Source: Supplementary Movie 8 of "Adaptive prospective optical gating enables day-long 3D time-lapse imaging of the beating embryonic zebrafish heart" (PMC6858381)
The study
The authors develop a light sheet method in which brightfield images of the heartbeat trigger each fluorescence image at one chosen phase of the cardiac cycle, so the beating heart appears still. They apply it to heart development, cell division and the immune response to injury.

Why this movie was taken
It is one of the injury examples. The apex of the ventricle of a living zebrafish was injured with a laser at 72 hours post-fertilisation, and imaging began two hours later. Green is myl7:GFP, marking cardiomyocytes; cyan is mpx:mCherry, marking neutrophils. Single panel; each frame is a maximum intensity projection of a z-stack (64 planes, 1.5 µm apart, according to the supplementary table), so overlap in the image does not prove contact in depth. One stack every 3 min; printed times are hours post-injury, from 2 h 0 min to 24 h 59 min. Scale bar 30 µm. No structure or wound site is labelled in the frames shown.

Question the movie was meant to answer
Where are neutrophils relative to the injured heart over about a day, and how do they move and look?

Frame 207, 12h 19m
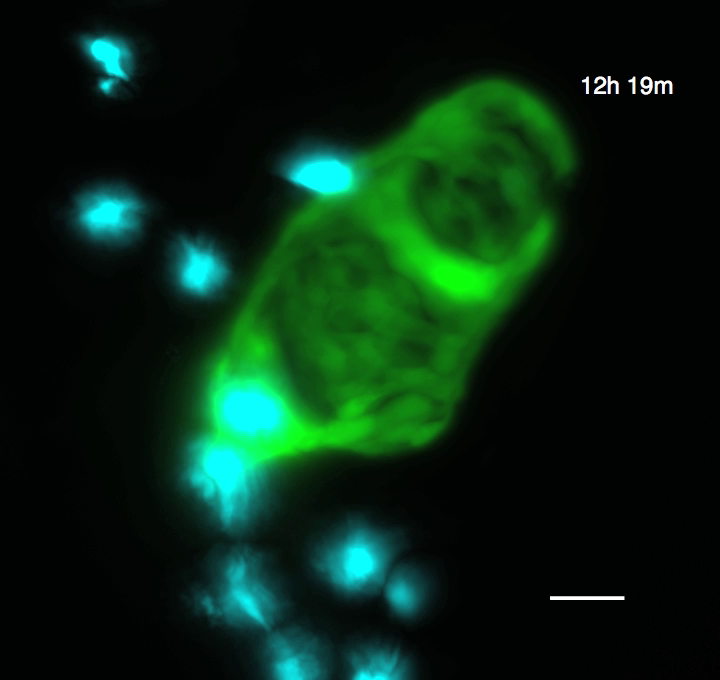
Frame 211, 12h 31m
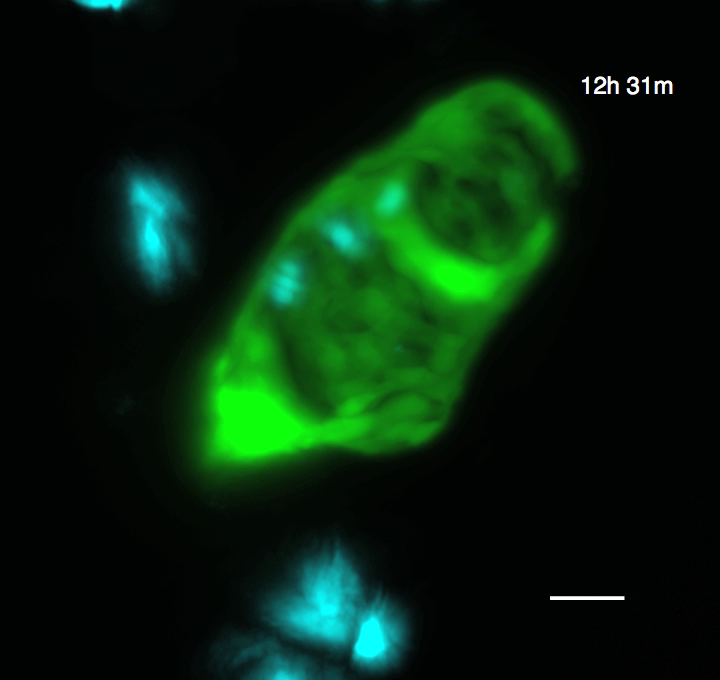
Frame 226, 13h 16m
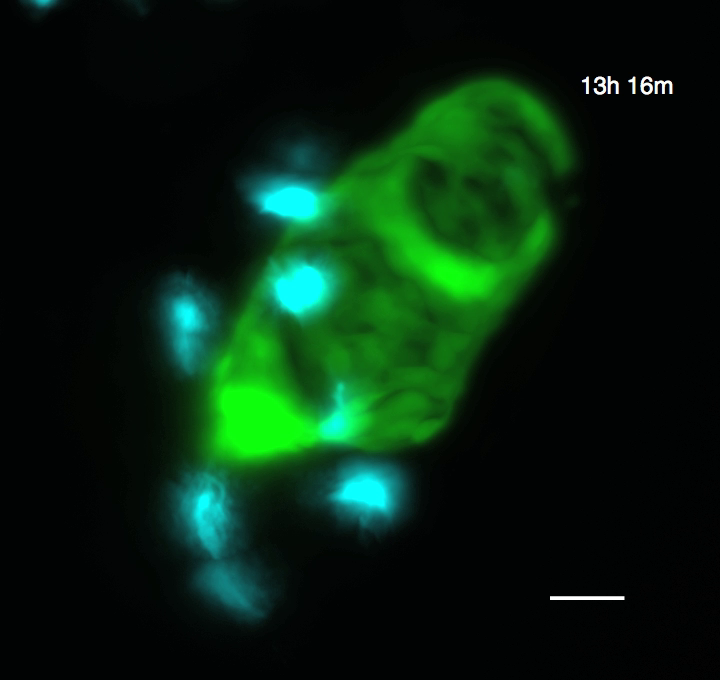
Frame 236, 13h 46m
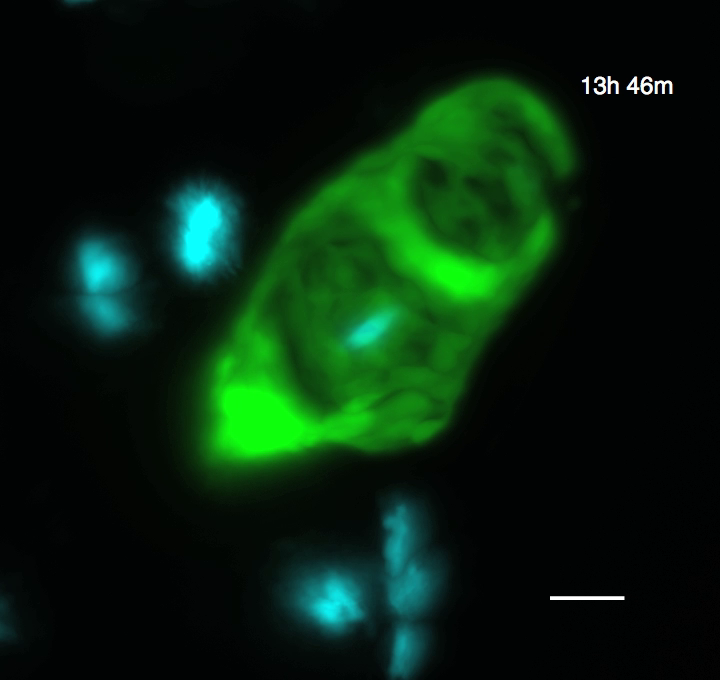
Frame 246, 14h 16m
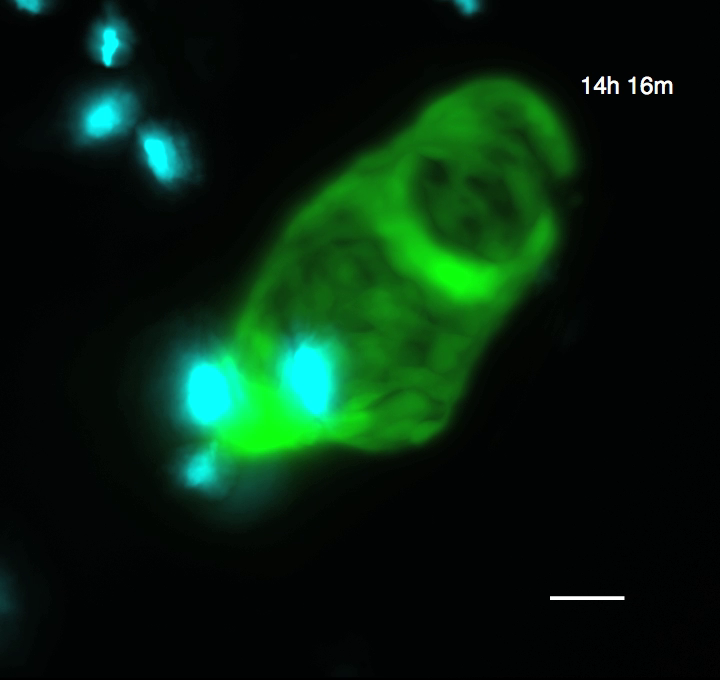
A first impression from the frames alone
A dumbbell-shaped neutrophil signal is pinched where it crosses the muscle edge. Seen: at 13h7m a two-lobed mCherry body has one lobe over the heart, one outside it, and a waist at the strut. At 13h16m a smaller signal with a thin process lies on the strut and a separate bright cell lies just outside. Known: neutrophils take hourglass shapes when squeezing through tissue barriers. Inference: this could be a cell passing between the outer surface and the wall, a cell tearing and leaving a fragment, or two neutrophils touching and parting. Wall crossing would differ from the surface crawling favoured so far.

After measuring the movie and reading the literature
Neutrophil dumbbell at heart edge: cause undecided
For one three-minute time point a neutrophil signal at the edge of a fish heart looks pinched into a dumbbell, but in this flattened view two overlapping cells or one stretched cell would look the same, so it does not show a cell squeezing through heart muscle.

The test that would decide this, looking at separate depth planes, cannot be run: the movie is a flattened projection. What follows concerns one body at one time point in one fish.

The dumbbell is real as an image. At 13h7m an mCherry body about 30 by 14 µm lies across the lower heart margin, with a saturated core that narrows from about 10 to 5 µm and widens again. Three minutes later there is a large body over the heart and a round one outside. At 13h16m a small body with a process lies on the strut and a separate cell lies outside.

Pinching by muscle is not supported. The waist is about 5 µm outside the bright line of the GFP strut and is shallow away from the saturated core. Eight other bodies in the movie match this one in size and neck; none is at the heart edge, six being well outside the heart and two over its face. Among bodies of similar size, 1 of 50 straddling the edge is necked, against 26 of 435 outside and 12 of 154 over the heart. A cruder first count did favour the edge, 6 of 137 against 19 of 1,274 outside, as did large bodies weakly, where visible pairs dominate.

Whether it is one cell or two is nearly open. Two real cells combined by projection gave a match in up to 70 of 400 trials, and two bodies follow it. But 6 of the 9 dumbbells have one neighbour or none in the next frame, some look like single bent cells, and this one has about the area of one ordinary body here, 1,927 against a median of 1,821 px. I put two overlapping cells at about 50% and one stretched cell at about 43%. Tracking is too ambiguous to help, and the small body at 13h16m cannot be called a fragment, because large bodies intervene and its size is near the 5th percentile of ordinary bodies.

The site is not the wound. Fig. 4b circles the wound at the opposite end of the ventricle, an estimated 130 µm away. Supplementary Fig. 3b draws neutrophil tracks crossing the heart outline on this side. The nearest later work, PMC7604347, tracked neutrophils in 3D from the pericardial wall onto the ventricle in the same injury model. I found no report of passage through the wall in the passages read. What remains new is an unexplained one-frame shape. Depth planes from 13h4m to 13h10m, and a second fish, are untested; neither other movie opened shows neutrophils.

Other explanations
(1) One elongated or bent neutrophil lying across the projected heart edge, about 43%. FOR: one-cell area; single-looking dumbbells elsewhere (frames 116, 159); an elongated body 77 px long beside the margin in frame 221; 164 un-necked bodies of this size also reach 60-90 px length. AGAINST: two bodies appear next. My single-patch control (0 of 400) does not count against it, as patches were chosen compact and un-necked. (2) One neutrophil squeezing through the myocardial wall, about 4%. FOR: the waist is near the muscle edge and hour-glass nuclei are known in constrictions (PMC6250837); a one-cell reading leaves room for it. AGAINST: waist about 5 µm outside peak GFP; 0 of the 8 other matching dumbbells is at the heart edge; in bodies of 1,200-2,400 px, necks occur in 1 of 50 straddling, 26 of 435 outside and 12 of 154 over the heart (frame 223 is classed as over the heart by that outline). (3) A cell tearing and leaving the small body of frame 226, about 2%. AGAINST: large bodies intervene in frames 224-225; 362 px is near the 5th percentile of ordinary bodies, 375 px. (4) Gating or codec artefact, about 1%: green frame correlation 0.951 against a movie median of 0.994, no doubled heart outline seen, fall plausibly from cells covering the region; the authors report poor synchronisation for Movies 6 and 7 but do not say so for Movie 8.

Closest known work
Nearest: PMC7604347 (opened): same laboratory line and injury; 3D tracks show neutrophils patrol the pericardium, reach the ventricle through adjacent points on the pericardial wall, swarm, then reverse migrate, at 4.3 µm/min on the ventricle. Same: neutrophils passing between pericardium and heart surface. Differs: no dumbbell or wall crossing in the passages read. What is left as new is only an unexplained one-frame shape. PMC8601713 (opened): neutrophils reverse migrate from ventricle to pericardium; no wall transit in passages read. PMC6581915 (opened): a macrophage squeezes through a pre-existing hole in the skin's collagen layer, holes 1-4 µm wide occur along the myosepta, and a neutrophil squeezes through collagen there; a different barrier. PMC6250837 (opened): review; nucleus becomes hour-glass shaped in constrictions. PMC13245898 (opened in part): elongated, shape-changing neutrophils in adult heart explants. PMC8298094 (abstract only): pioneer neutrophils release fragments in zebrafish swarms.

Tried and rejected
Counting bodies before and after each dumbbell to tell one cell from two: equivocal, and it lowered my two-cell estimate from 65% to 50%. Linking bodies between frames: better than chance (18.3 µm median at 3 min against 43.6 µm at 90 min) but too ambiguous for identity. Area or signal conservation: fails, as the display is saturated and 1,927 px becomes 3,606 plus 1,716 px. A first edge-enrichment count went the reader's way: 6 of 137 straddling against 19 of 1,274 outside and 3 of 430 inside. With a steadier outline and size classes it vanished in mid-size bodies. Among large bodies it was 16 of 53 straddling, 21 of 83 outside and 7 of 53 over the heart; the straddling examples shown were mostly visible pairs beside the wedge, so the neck detector does find visible cases. The outline is a thresholded projection, so edge distances are approximate: frame 223 moved from 60% to 81% inside between outlines.

